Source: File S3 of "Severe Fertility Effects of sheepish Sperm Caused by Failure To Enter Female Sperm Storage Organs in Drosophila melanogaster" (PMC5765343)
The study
The authors examine shps, a mutation isolated in a chemical mutagenesis screen for male-sterile flies, and test which step of male reproduction it affects, from sperm in the male to use by the female.

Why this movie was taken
To compare sperm motion between genotypes and between sites. Sperm were dissected into Ringer's solution on a slide and filmed with a high-speed monochrome camera; no fluorescent marker is described for this imaging. Four labelled panels: left, control males (shps/TM3, heterozygous); right, shps mutant males; top, sperm from the seminal vesicle of unmated 5-day-old males; bottom, sperm from the uterus of Canton-S females, within 15 min of the end of copulation. Recorded at 300 frames/s for 1000 frames (about 3.3 s); about half the frames in this file are distinct, so its exact time step is unsure. Each panel is 228 × 320 pixels; 28 pixels are 10 µm in the original recording. No clock or scale bar.

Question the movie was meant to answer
How do the sperm and their tails move in each panel, and does this differ by genotype or by site?

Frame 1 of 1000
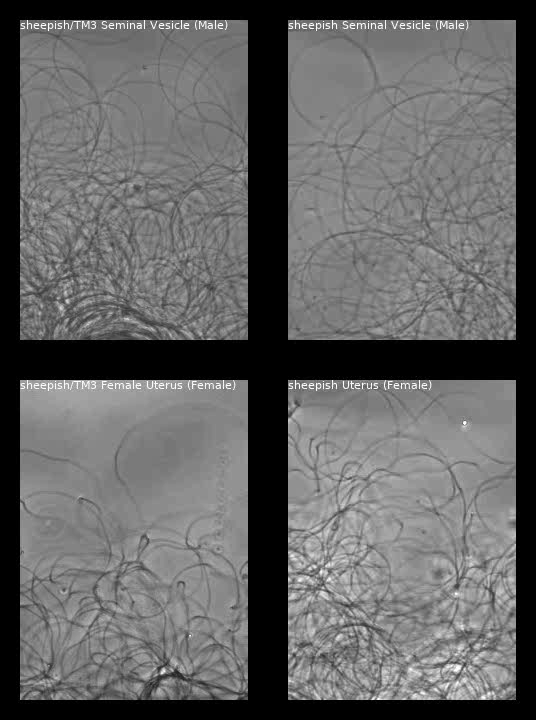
These are Drosophila sperm, giant cells almost 2 mm long, nearly all of it tail. In each tail, dynein motors slide the microtubule doublets of an axoneme against one another, which bends the tail and propagates waves along it, with long mitochondrial derivatives running alongside. Each field spans only about 80 × 115 µm, so we see segments of many overlapping cells and rarely a whole sperm. Males hold mature sperm in the seminal vesicle. At mating these mix with seminal fluid and enter the uterus, from which sperm normally move into the seminal receptacle and spermathecae. The panels ask whether losing shps alters tail beating before transfer, after it, or both.

In both seminal vesicle samples, the tails lie in broad, smooth arcs and near-circles, bundled in places, so mutant males clearly make and store long sperm; the different crowding may just reflect dissection. In the control uterus, many tails carry tighter bends, hooks and narrow loops, probably active bending after mixing with seminal and female fluids. Mutant sperm did reach the uterus; some show hooks near the edge of the mass, while many others keep round coils. A single frame freezes shape, so beating and wave direction cannot yet be judged.

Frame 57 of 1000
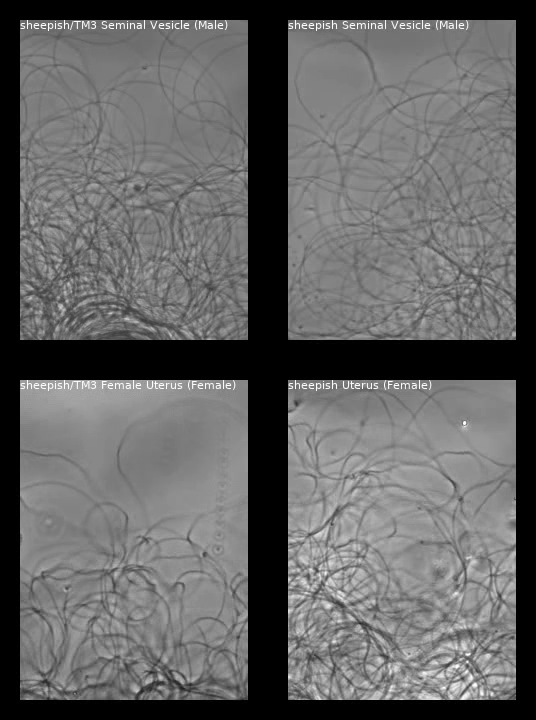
Axonemes are beating at both sites and in both genotypes, so losing shps does not paralyse these sperm. In the control uterus, a narrow hook at the edge of the mass renews its bend about every 12 frames, roughly 25 times per second at the stated rate, while it opens into a broad arch and shifts inward. On an outlying arch above it, bends return about every 23 frames (13 per second) and run along the tail away from the mass at about 450 µm/s. In the mutant uterus, free tails reshape their hooks while small particles there stay put, which favours dynein-driven bending over drift, although tangled neighbours can also pull one another.

Vesicle tails beat too, but in small, regular waves that leave their arcs almost unchanged. Several control arcs cycle about every 36 frames (8 per second) and one every 23 (13 per second), whereas several mutant tails cycle every 12–14 frames (21–25 per second). Crowding could contribute, and few tails are clear enough to follow. The large outlying mutant circle narrows slightly, and a broad arch lower in the field disperses. Heads cannot be told from tail tips, so these waves do not yet show which way a cell would swim.

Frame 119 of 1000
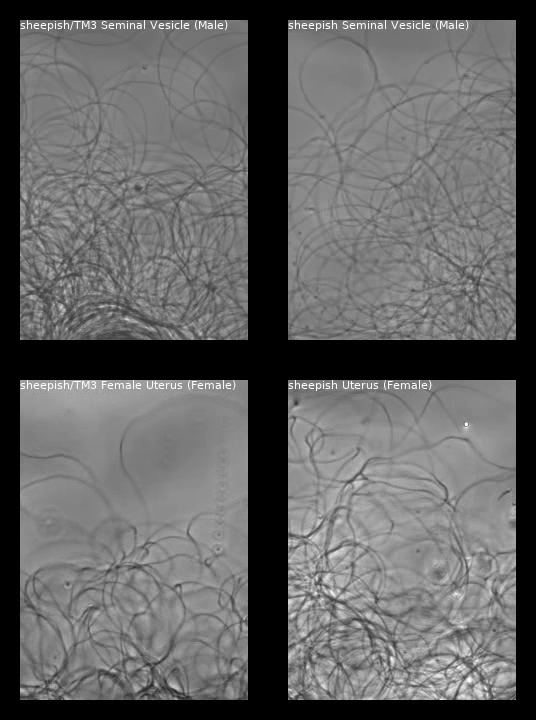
Dynein keeps bending the tails, and mutant axonemes reverse their bends rhythmically. In the mutant uterus, a free tail beside the large arch hooks and straightens several times within about 0.2 s, returning to its straight phase about every 17 frames (roughly 18 per second at the stated rate). On another mutant tail, beyond the far side of the arch, bends return about every 16 frames and run outward from the mass at about 425 µm/s, so this axoneme propagates waves rather than twitching locally. A stray tail nearby sharpens its low crest into a peak while a particle beside it barely shifts. Around the arch, mutant tails gather into thicker strands, probably because neighbours beating in close contact are drawn alongside each other.

In the control uterus, narrow hooks open into round loops, one outlying tail hardly changes, and the outlying arch goes on carrying waves away from the mass. Round coils are therefore not specific to the mutant.

Mutant seminal vesicle tails fan out from a dense strand, while outlying arcs of both genotypes largely hold their shape and beat with small amplitude. No genotype difference in uterine beating is established yet.

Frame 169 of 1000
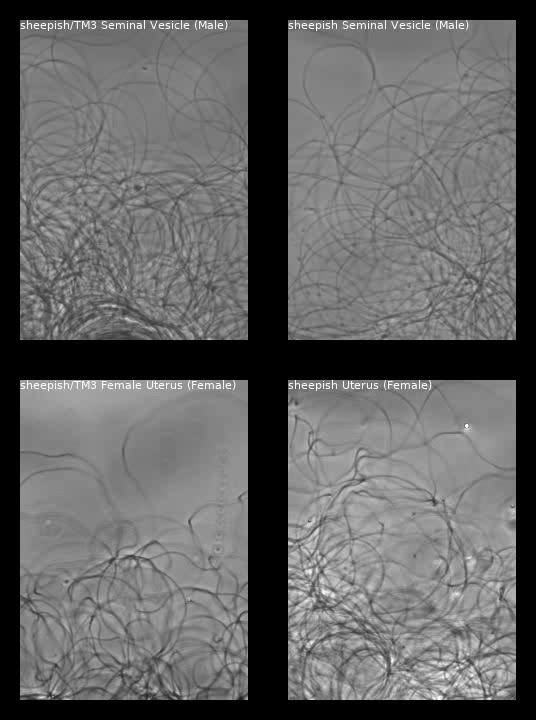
At least three mutant sperm are beating repeatedly in the uterus. At the shoulder of the large arch, a free tail end straightens and hooks over about every 14–18 frames, roughly 17–21 times per second at the stated rate, as expected if dynein activity switches between sides of the axoneme. On the stray tail, bends return about every 21 frames and pass along it toward this shoulder at about 200 µm/s, with roughly 15 µm between successive bends. The crest seems to sharpen and round in place only because each passing bend replaces the last; the bends travel although the cell hardly moves. Beyond the arch, another tail keeps sending waves outward, so direction relative to the mass differs between cells. At the arch's other shoulder, several tails converge on a junction, probably held by entanglement.

In the control uterus, loops at the top of the mass gather into a shared ridge, and a tail at the margin re-forms a kink about every 14 frames, with bends running toward the mass at about 600 µm/s. Mutant seminal vesicle tails align into longer strands radiating from their dense focus, while the outlying circle tightens slightly. Control vesicle arcs keep their outlines. Heads are not visible, so swimming direction remains unknown.

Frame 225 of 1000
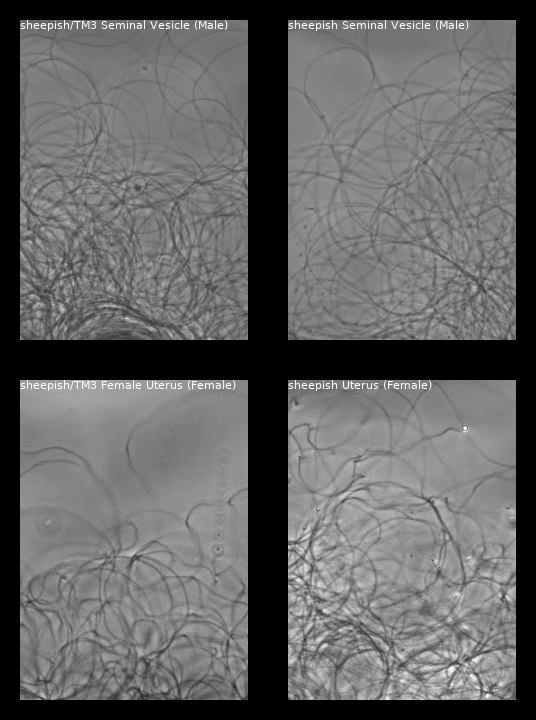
The mutant axonemes in the uterus sustain their beat rather than giving an isolated twitch: the free tail at the arch's shoulder keeps alternating between an upright hook and a flattened fold, roughly every 16 frames, with its base still held in place. The stray tail's broad crest breaks into a shorter S-bend beside a particle that barely moves, as successive bends pass along it toward the shoulder. In the arch's far limb, strands spread apart and then close into a straighter, thicker cable below the same junction. Entanglement probably turns individual beating into shared tension there, with little forward travel.

Control uterine tails also reshape: the shared ridge separates into two foci, about 9 µm apart, each with loops fanning from it. A second outlying arch moves steadily outward and draws close to the first, which still carries waves away from the mass. The marginal tail goes on kinking and rounding about every 14 frames (22 per second at the stated rate). Vesicle arcs of both genotypes shift more gently, although the mutant circle is now about 23 µm across, down from 28 µm at the start. Both genotypes therefore propagate bends after transfer, at overlapping rates.

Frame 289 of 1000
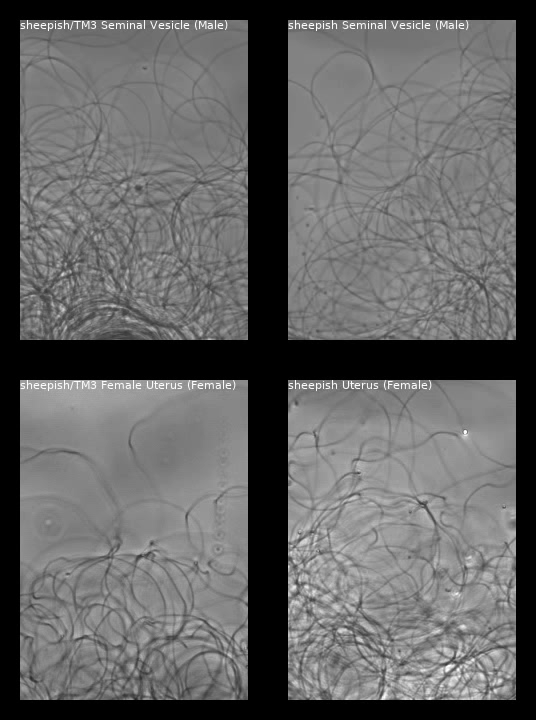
Control sperm in the uterus are moving collectively: the two foci on the ridge move apart, from about 9 to 14 µm, while deeper tails gather into nested, nearly parallel arcs. Above them, the two outlying arches meet and then run side by side, one still carrying bends away from the mass about every 23 frames. Tails beating in close contact probably fall into line through drag and contact. The marginal tail keeps kinking and rounding about every 14 frames, and a second tail swings in beside it, whereas another outlying tail hardly moves, which argues against bulk flow.

In the mutant uterus, the stray tail beside the nearly stationary particle alternates between a slope and a rounded crest about every 25 frames (12 per second at the stated rate). Each bend runs along the tail toward the ring's shoulder at about 190 µm/s, so this is a travelling wave. The arch's far-limb strands separate and rejoin below the same junction, showing that the cable is a loose, reversible bundle rather than a lasting one.

The outlying mutant vesicle circle narrows further, from about 23 to 20 µm, and the strand near its dense focus frays; control vesicle arcs keep their outlines.

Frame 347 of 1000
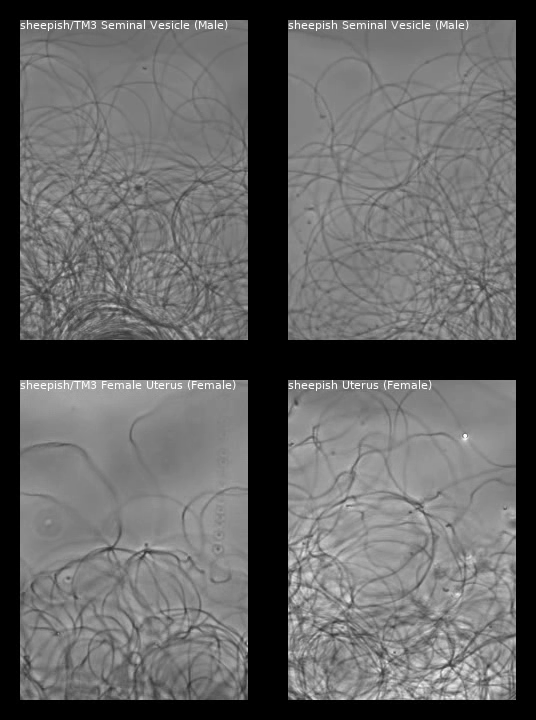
Mutant tails in the uterus are falling into line around a shared coil. The large arch rounds into a more continuous ring as its far-limb strands draw together, and tails crossing its interior, irregularly curved at first, become several shallow, nearly parallel arcs. Contact and drag between beating neighbours probably align them, while tension from the persistent junction holds the ring in place. At the opposite shoulder, the free tail still folds and straightens over a nearly fixed base. Beyond the ring, another tail sends bends outward about every 15 frames (20 per second at the stated rate) at nearly 600 µm/s.

Control uterine sperm do much the same: their loops stay gathered at two foci along the ridge, and deeper tails nest into a round coil. The marginal tail relaxes into a smoother arch as its beat becomes smaller, though it keeps its rhythm of about 22 per second. Collective coiling is thus shared by both genotypes and cannot by itself mark a shps defect.

In the mutant vesicle, the outlying circle goes on shrinking, to about 17 µm across from 28 µm at the start, while its crossing and base hold their places. The tail is probably sliding along its own length and drawing the loop in. Control vesicle arcs scarcely move.

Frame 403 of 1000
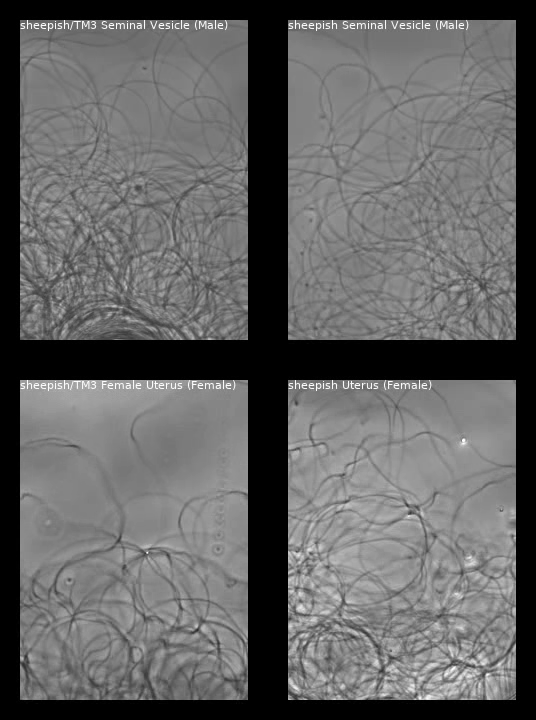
Mutant axonemes go on reversing their bends in the uterus while entanglement holds the cells in place. A short free tail end projecting from the ring's persistent junction alternates between a flattened shape and an upright step or hook about every 14–16 frames (19–21 per second at the stated rate), all while its base stays at the junction. Tail ends at the edge of the mass also fold and re-extend, so beating is not confined to the tails followed earlier. The stray tail still passes bends toward the ring's other shoulder. Inside the ring the shallow arcs stay roughly parallel but are redrawn, and deeper tails gather into a clearer round coil, probably aligned by contact and drag.

In the control uterus, the deep coil instead loosens into wider, overlapping loops below the two lasting foci. A small hook at the margin alternates between a round loop and a pointed end as it shifts a few micrometres outward. Coiling is therefore transient there too.

The outlying mutant vesicle loop shrinks again, to about 13 µm, as its two limbs close on each other, whereas control vesicle arcs hardly change. Bends clearly travel along mutant tails, but without visible heads their thrust cannot be judged.

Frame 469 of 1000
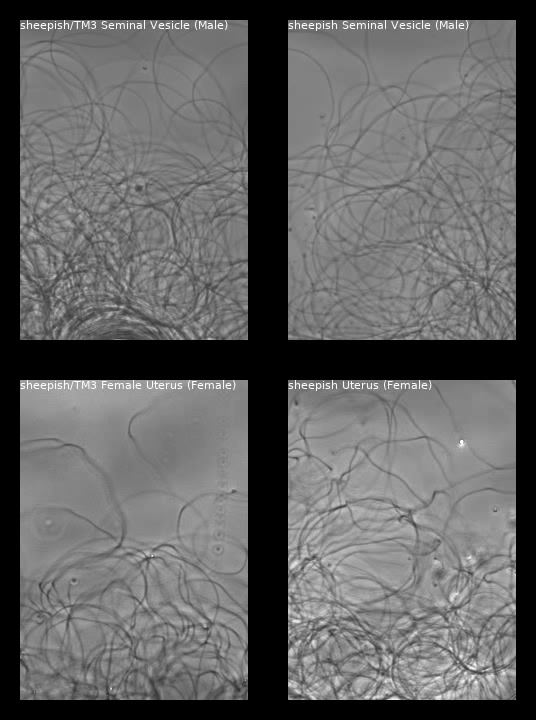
Tension and bending in the entangled mutant uterine sperm now push slack out of the shared ring. Below the persistent junction, a small bulge appears on the far limb and grows into a side loop while the rest of the ring holds. Probably one or more tails are buckling outward or sliding relative to their neighbours, though a tail passing through focus could contribute. The short free end at the junction flattens and hooks again about every 14 frames, and the stray tail still carries bends toward the ring's other shoulder. Arcs inside the ring become wavier, and the deep coil loosens, so coiling is transient in mutants as in controls.

In the control uterus, broad loops below the foci give way to shorter, tighter bends, and several neighbouring tails at the left margin carry nearly parallel hooks, suggesting local alignment of their bends. The right marginal arch curls into an almost closed loop.

In the mutant vesicle, the outlying loop is drawn in completely: from about 13 µm it shrinks to 10 µm and then collapses onto the strands below by about frame 461. Probably the tail slides along its own length under its own waves, though a pull from tangled neighbours could do the same. Control vesicle arcs barely move.

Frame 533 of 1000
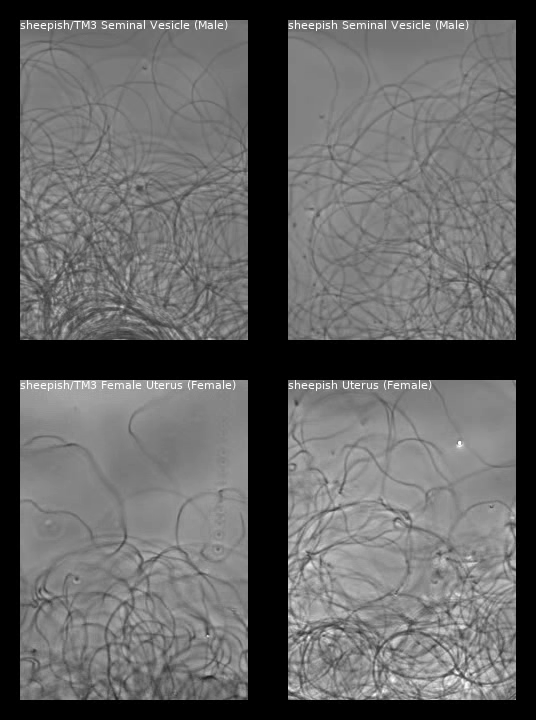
Mutant axonemes in the uterus keep up a rhythmic beat while tension in their bundle redistributes. A short free end at the junction alternates between a straight and a curled shape; successive curls lie 18 frames apart, about 17 per second at the stated rate. Above it, the stray tail and a second S-shaped tail both carry bends toward the near side of the ring, at about 250 µm/s. The side loop vanishes early in the interval, so it was a passing buckle or a tail crossing focus rather than lasting release of slack. The far limb then kinks, straightens and bows again, while some strands fan out from the junction into a second, outer arc. Deeper tails gather again into two round coils.

In the control uterus, neighbouring hooks at the left margin nest more tightly, probably through contact and drag, while the outlying left arch still sends bends away from the mass about every 25 frames (12 per second). In the mutant vesicle, a second outlying tail sweeps toward the strand left after the loop collapsed; control vesicle arcs barely move. Rhythmic, travelling bends therefore survive loss of shps, but thrust is not shown.

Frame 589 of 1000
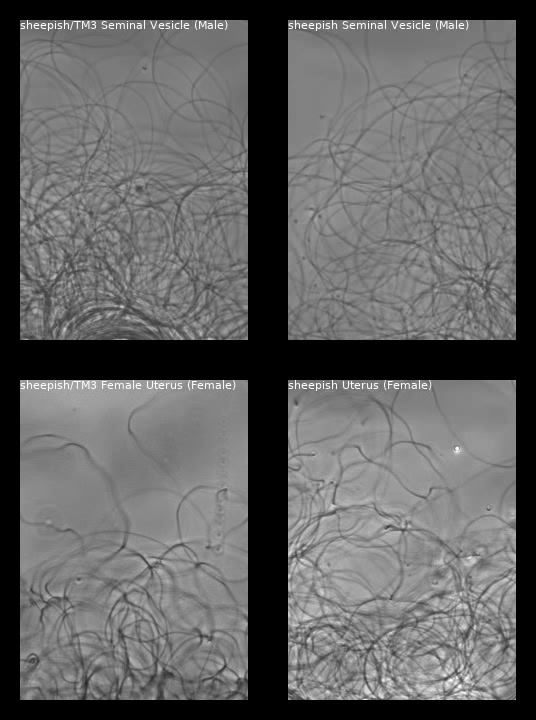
Mutant sperm in the uterus are splitting their shared ring into two load paths. The tails that had begun to fan out from the junction gather into a thick outer cable reaching the deeper mass, leaving a thin, wavy inner limb. Beating and contact probably shift tails from one bundle to the other, although some may simply be entering focus. The free end at the junction still hooks and flattens, and the step at the end of the S-shaped tail softens and sharpens about every 16 frames, roughly 19 times per second at the stated rate. The two deep coils loosen once more.

In the control uterus, nested hooks at the left margin spread apart, deeper tails draw into a narrow sheaf of loops, and the nearly closed right loop opens slightly. That loop carries small bends toward the mass about every 13 frames (23–24 per second).

Mutant vesicle tails stay gathered at a star-like focus, while control vesicle arcs barely move. Mutant vesicle tails are thus not less mobile here, though looser packing could explain that difference. Bends travel in both genotypes, but no head is visible, so thrust cannot be inferred.

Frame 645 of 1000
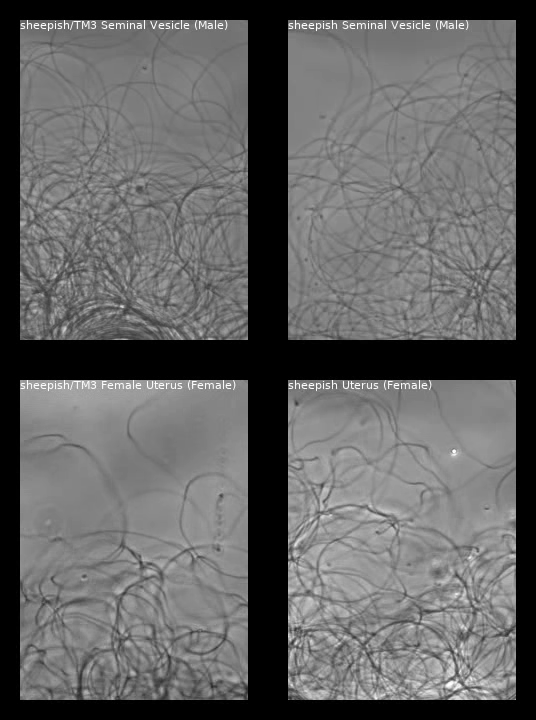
Mutant uterine axonemes keep bending rhythmically, and bends pass from one end of a tail to the other. Along the S-shaped tail, the crest hooks and straightens through about three cycles while the far step sharpens and softens. Crest cycles last about 19–20 frames, roughly 15–16 per second at the stated rate. Between step and crest, each bend travels toward the crest at about 260 µm/s, with about 16 µm between successive bends. Crest and step probably look paired because they lie roughly two such spacings apart, rather than because the whole tail bends at once.

The outer cable from the junction thins into separate arcs, while the inner limb bows, kinks and then breaks up in outline. The two load paths I proposed were therefore temporary at most. Short ends at the junction still fold and extend.

In the control uterus, the narrow sheaf spreads into broader arches, left-margin hooks regather into a knot, and the right loop narrows toward its base while carrying bends toward the mass about 23 times per second. Mutant vesicle strands still radiate and shift around their focus; control vesicle arcs barely move.

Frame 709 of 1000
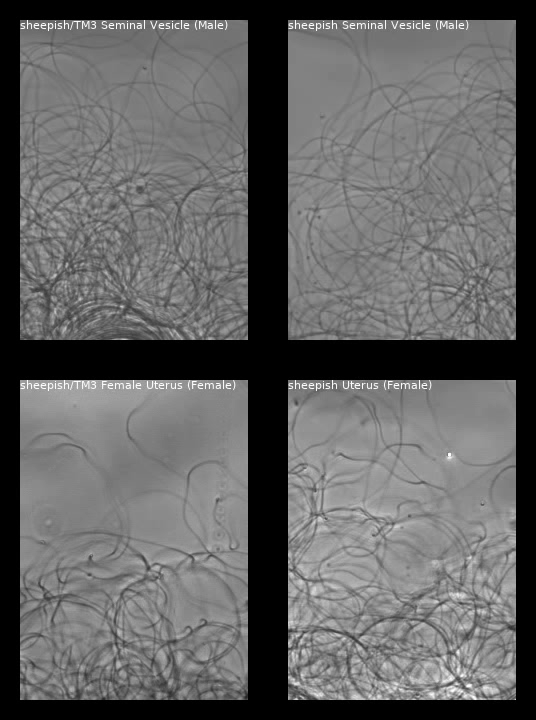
Mutant tails in the uterus are still beating, but the bundle joining them is loosening. Below the long-lasting junction, an inner tail is drawn nearly straight down, then shortens into a curl beside it. By the end the limbs have spread into faint, separate arcs, probably because tension has fallen, though tails leaving focus could contribute. Deeper tails instead gather into a thick, arched strand and a round coil.

The S-shaped tail keeps bending while nearby particles creep only slightly. Its crest and far step change together for two cycles, then the step extends while the crest stays rounded, so its bends no longer follow one another as regularly. Its crest cycle is still close to 18–19 frames, about 16 per second at the stated rate.

In the control uterus, the right loop opens and shortens to an arch that renews its bend about every 12 frames (25 per second), and a hooked tail within it keeps bending. Broad arches below give way to tighter coils. Mutant vesicle strands keep shifting; control arcs barely move. Rates in the two uteri overlap, although this control loop beats faster than the mutant tail beside it in time, and tails within one field also differ.

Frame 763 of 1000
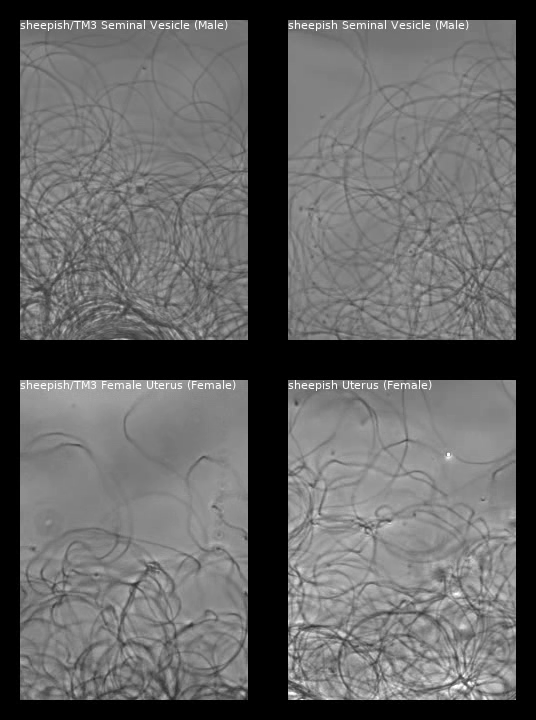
Mutant sperm in the uterus are pulling their shared bundle tight again. Tails linking the ring's two shoulders straighten from a shallow arch into a nearly level strand, while the long-lasting junction shifts steadily toward the opposite shoulder, by 7–8 µm in about 0.2 s at the stated rate. A nearby particle moves less than 2 µm, so this is probably collective pulling or sliding by beating tails rather than flow. On the junction's other side, tails gather into a lens of nested arcs, so the loosening I described earlier was temporary. Deeper strands now radiate from a star-like focus, as in the mutant vesicle.

The stray tail near the bright particle alternates between a slope and a rounded crest about every 24 frames (13 per second), and each bend travels away from the particle, inward along the tail, at about 250 µm/s.

In the control uterus, tails below the main focus draw into a bent sheaf, and the right arch switches between a rounded and a peaked apex about every 12 frames (25 per second), with bends running toward the mass. Control vesicle arcs barely move. Collective movement and wave propagation thus survive loss of shps.

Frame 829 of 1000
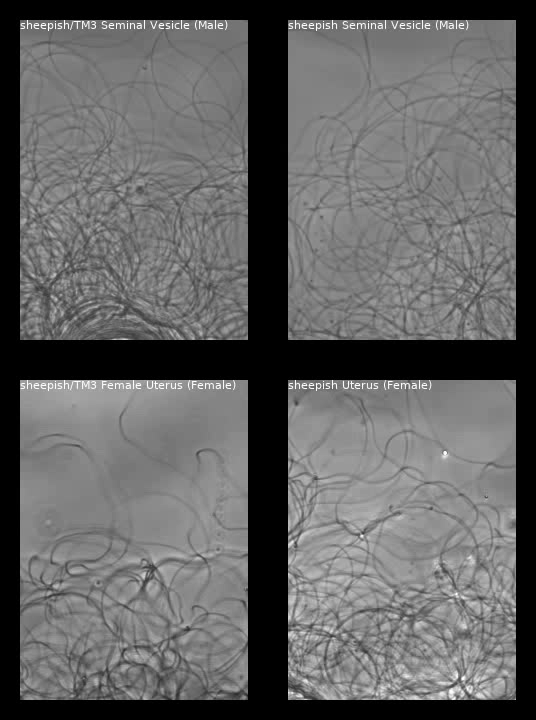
Mutant uterine axonemes keep bending while the bundle reorganises around its junction. The junction creeps only about 2 µm further toward the opposite shoulder, far less than before, so the pull is probably now balanced by the tails on its other side. There, loosely nested arcs draw into a thicker, continuous arch. A free end at the junction curls, flattens, curls again and flattens. The thick deep strand and round coils disperse into a crossing mesh, although the star-like focus partly remains.

On one tail above the ring, a bend near its outer end appears progressively further inward, then reappears outward and repeats, about every 39 frames (8 per second at the stated rate). The stray tail above it keeps a faster rhythm, about every 24 frames. Tails in one field therefore differ in beat rate. Heads and tail ends cannot be told apart, so the direction of the wave along the cell is unknown.

In the control uterus, the sheaf spreads while its focus persists, and the right arch narrows into a hook that still renews its bend about every 12 frames (25 per second). Mutant vesicle tails shift more visibly than the nearly stationary control arcs.

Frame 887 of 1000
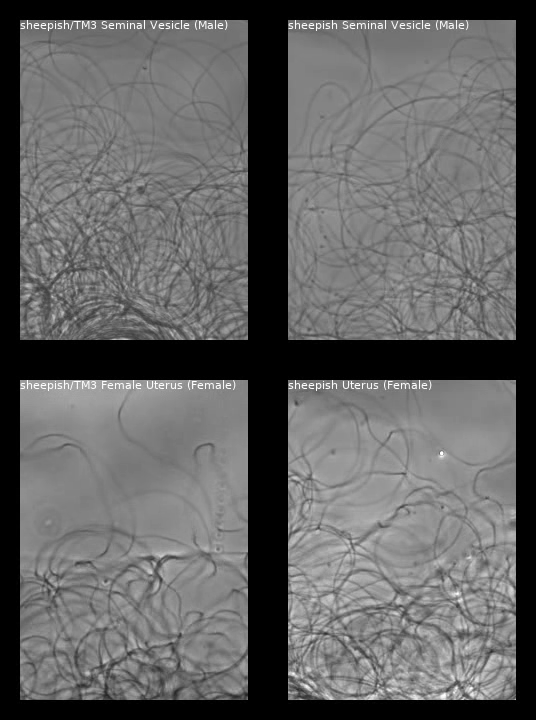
Mutant uterine sperm still pull on their shared bundle: the junction slips about 4 µm further from the thick arch, so the balance of tension I proposed was brief at best. The arch holds for most of the interval, then frays into wavy strands. Tails are probably sliding past one another or losing contact, though some may leave focus. Short ends beside it keep curling.

The stray tail near the bright particle folds into a hook and re-extends about every 24–26 frames (12 per second at the stated rate). On the tail below it, each bend sharpens to a point, rounds and moves inward at about 220 µm/s, repeating about every 37 frames (8 per second). This supports the inward-travelling wave suggested before.

In the control uterus, left-margin loops draw into a star-like knot, and the right hook opens and recurls in place about every 12 frames, three times as often as the slower mutant tail. Mutant vesicle tails raise a taller outlying arch, while control vesicle arcs hold their outlines and show only small waves. Both genotypes bend at both sites.

